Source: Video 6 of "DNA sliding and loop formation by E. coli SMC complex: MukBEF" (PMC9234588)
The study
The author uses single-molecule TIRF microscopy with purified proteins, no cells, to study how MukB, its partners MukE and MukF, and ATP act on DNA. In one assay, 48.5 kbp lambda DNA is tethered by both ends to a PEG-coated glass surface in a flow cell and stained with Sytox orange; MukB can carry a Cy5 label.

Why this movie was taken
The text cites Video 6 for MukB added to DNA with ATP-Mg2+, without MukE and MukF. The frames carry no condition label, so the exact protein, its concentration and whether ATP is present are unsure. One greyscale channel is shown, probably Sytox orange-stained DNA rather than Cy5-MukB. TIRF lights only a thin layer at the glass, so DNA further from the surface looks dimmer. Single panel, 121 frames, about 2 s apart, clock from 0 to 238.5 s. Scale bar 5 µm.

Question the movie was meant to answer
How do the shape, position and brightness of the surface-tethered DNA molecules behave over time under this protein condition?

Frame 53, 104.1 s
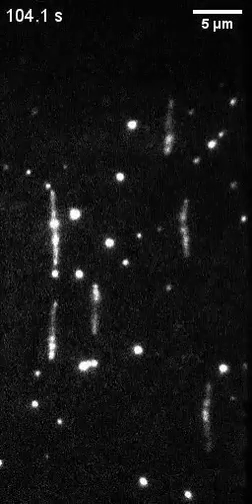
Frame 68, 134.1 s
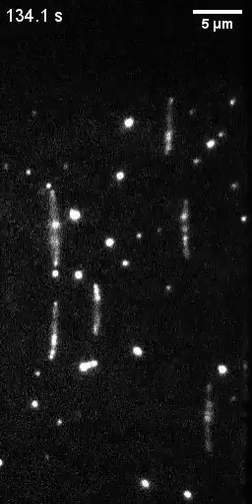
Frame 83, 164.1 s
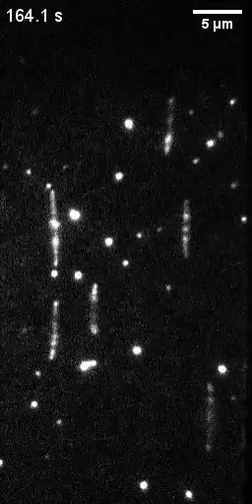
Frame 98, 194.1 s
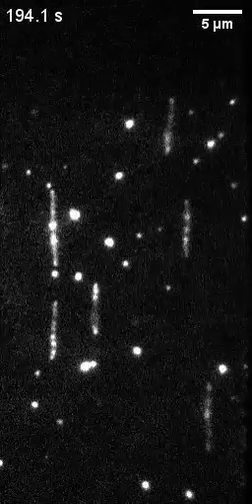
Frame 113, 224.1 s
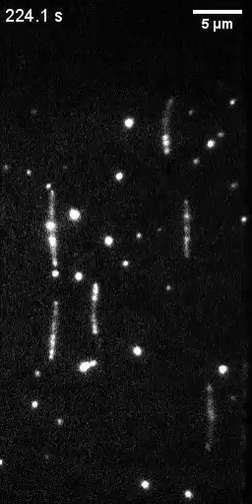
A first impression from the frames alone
A drifting particle appears against one compact DNA, then a matching spot is caught and kept by the neighbouring tether. Seen: at 96.0 s the bright body beside the longest tether is briefly double. By 99.9 to 102 s it is single again and a new compact spot sits on the tether, where it stays to 238.5 s, swinging with the strand. The notes found no loss of signal from the rest of the strand. Inference: a DNA or DNA-protein particle touched one compact DNA without lasting attachment and was then captured by the extended tether. Linking between separate DNAs (in trans) would be an important activity for MukB alone. Contrary reading: the two events may involve different particles, or an already sticky aggregate landed on the tether.

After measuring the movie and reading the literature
Stretched DNA gains and keeps one bright speck
In one movie a glowing speck appears beside one DNA for a single frame, and about four seconds later a bright spot sits on the neighbouring stretched DNA and stays; this was seen on one of six DNAs, and nothing here tests whether the protein MukB causes it.

What is not tested comes first. This movie has no protein channel, no second DNA colour and no protein-free partner that I opened. It cannot show that MukB joins two DNAs.

What is seen is one event, on one of six extended DNAs. At 96.0 s, for a single frame, a compact extra spot lies beside the very bright loose body, with a flux near 10,000 against noise of about 1,400. At 99.9 s a new spot is on the neighbouring long tether. It stays to the end, holds its height within about one pixel and swings with the strand. The tether's signal rises from 94,000 to 108,000 over the next ten frames; the added light sits in one 16-pixel stretch, with no matching loss elsewhere.

Arrival of outside material is the best account, about 75%. Two sudden changes traced in the 10 nM movie look different: a tether end recoils, one part dims, another brightens, and the total holds or falls. Against this account, the tether's total later sinks to 98,000 and its lower part dims by about 4,000, although the spot remains. Slack DNA drawn down from above the thin lit layer, a difficulty the paper itself raises, therefore keeps about 20%.

The first reader's chain of events is weaker. The contact with the compact DNA is a projected overlap in one frame. Visitor and spot may be two particles: diffusion fits the distance, and a chance coincidence is about 0.5-1%, but this was estimated afterwards and ignores particles in the dark. Intensities are clipped and match only in order of size.

Sticking need not be specific either. Large bright objects drift through this movie and another, a speck settles on apparently bare surface in mmc5, and a blob that passed over another tether at frames 106-107 did not stay. No repeat was found in the one testable movie.

The condition also needs correcting. Caption order, checked against three files, suggests that this is 100 nM MukB without ATP, not MukB with ATP; this is an inference.

The nearest known results are in the paper itself: bulbs within single DNAs, and free DNA caught by surface-fixed MukB. For B. subtilis SMC, bridging of DNA loops is known. What is left as new is a single landing of an unidentified particle on a tethered DNA: real in the pixels, of modest interest until controls count captures with and without MukB.

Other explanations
(1) Internal compaction, slack from above the lit TIRF layer pulled into a bulb: about 20%. For: the paper warns that bulbs gain light as DNA nears the surface; a gradual bulb forms on the same strand near y 240 over frames 16-40; the tether total later falls towards its old level while the lower part dims by about 4,000. Against: the spot appears in one frame with a net gain and no immediate loss; the two mmc5 jumps traced to a recoiling tether end kept or lowered the total (12.6-13.6k to 11-13k; 92-97k to 72-87k). (2) Visitor and spot are two particles: about 30-35% within the capture account. For: specks are common, one of similar flux (10,400) lay about 20 um away in frame 48. (3) Sticky aggregate, not specific MukB bridging: not separable. For: large out-of-focus bright objects in frame 22 and in mmc9 frame 80; in mmc5 a speck settles on apparently bare surface at frames 76-79 and is gone by frame 250. (4) Particle merely passing over: excluded by persistence; such a pass over the upper right tether at frames 106-107 leaves nothing by 109, so of two approaches noted, one ended in a lasting spot. (5) Splice, repeated frame or drift: not supported.

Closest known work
Nearest opened: PMC9234588 (source): same assay, bulbs within one DNA by MukB alone and free DNA caught by surface-fixed MukB. Left as new: only a single possible case of a free particle caught by a tethered DNA, particle and cause unidentified. PMC4725763 (opened, passages): B. subtilis SMC clusters condense flow-stretched DNA by bending and by bridging loops; says MukB also condenses DNA without ATP and that earlier tweezers work showed SMC proteins bridge DNAs; in the passages read, its own bridging is within one DNA. PMC8934648 (opened, passages): MukB-MukB hinge contacts stabilise loops, shown in gels. PMC4937444 (opened by keyword; only references hit): topological loading of MukB. Seen as search abstracts only: PMC6881171 (cohesin tethers DNAs in trans, ATP-dependent, single step) and PMC12865461 (yeast condensin as transient crosslinker between lambda DNAs). An earlier tweezers paper on MukBEF bridging is recalled from memory; the identifier I tried was not available.

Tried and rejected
Matching visitor and spot by intensity: 9,900 versus about 13,600, inconclusive because of clipping; Gaussian fits of the saturated spot gave unusable fluxes. Frame-74 step on the lower left tether: flux 23,858 to 25,559 around the spot and no visitor seen, so probably internal. mmc5 jumps at frames 469 and 1018: one tether end lets go; the smaller mmc5 steps were listed but not inspected one by one. mmc9 step detection swamped by a flash. Not run, and needed: two-colour DNA, Cy5-MukB channel, protein-free control, count of captures against approaches.

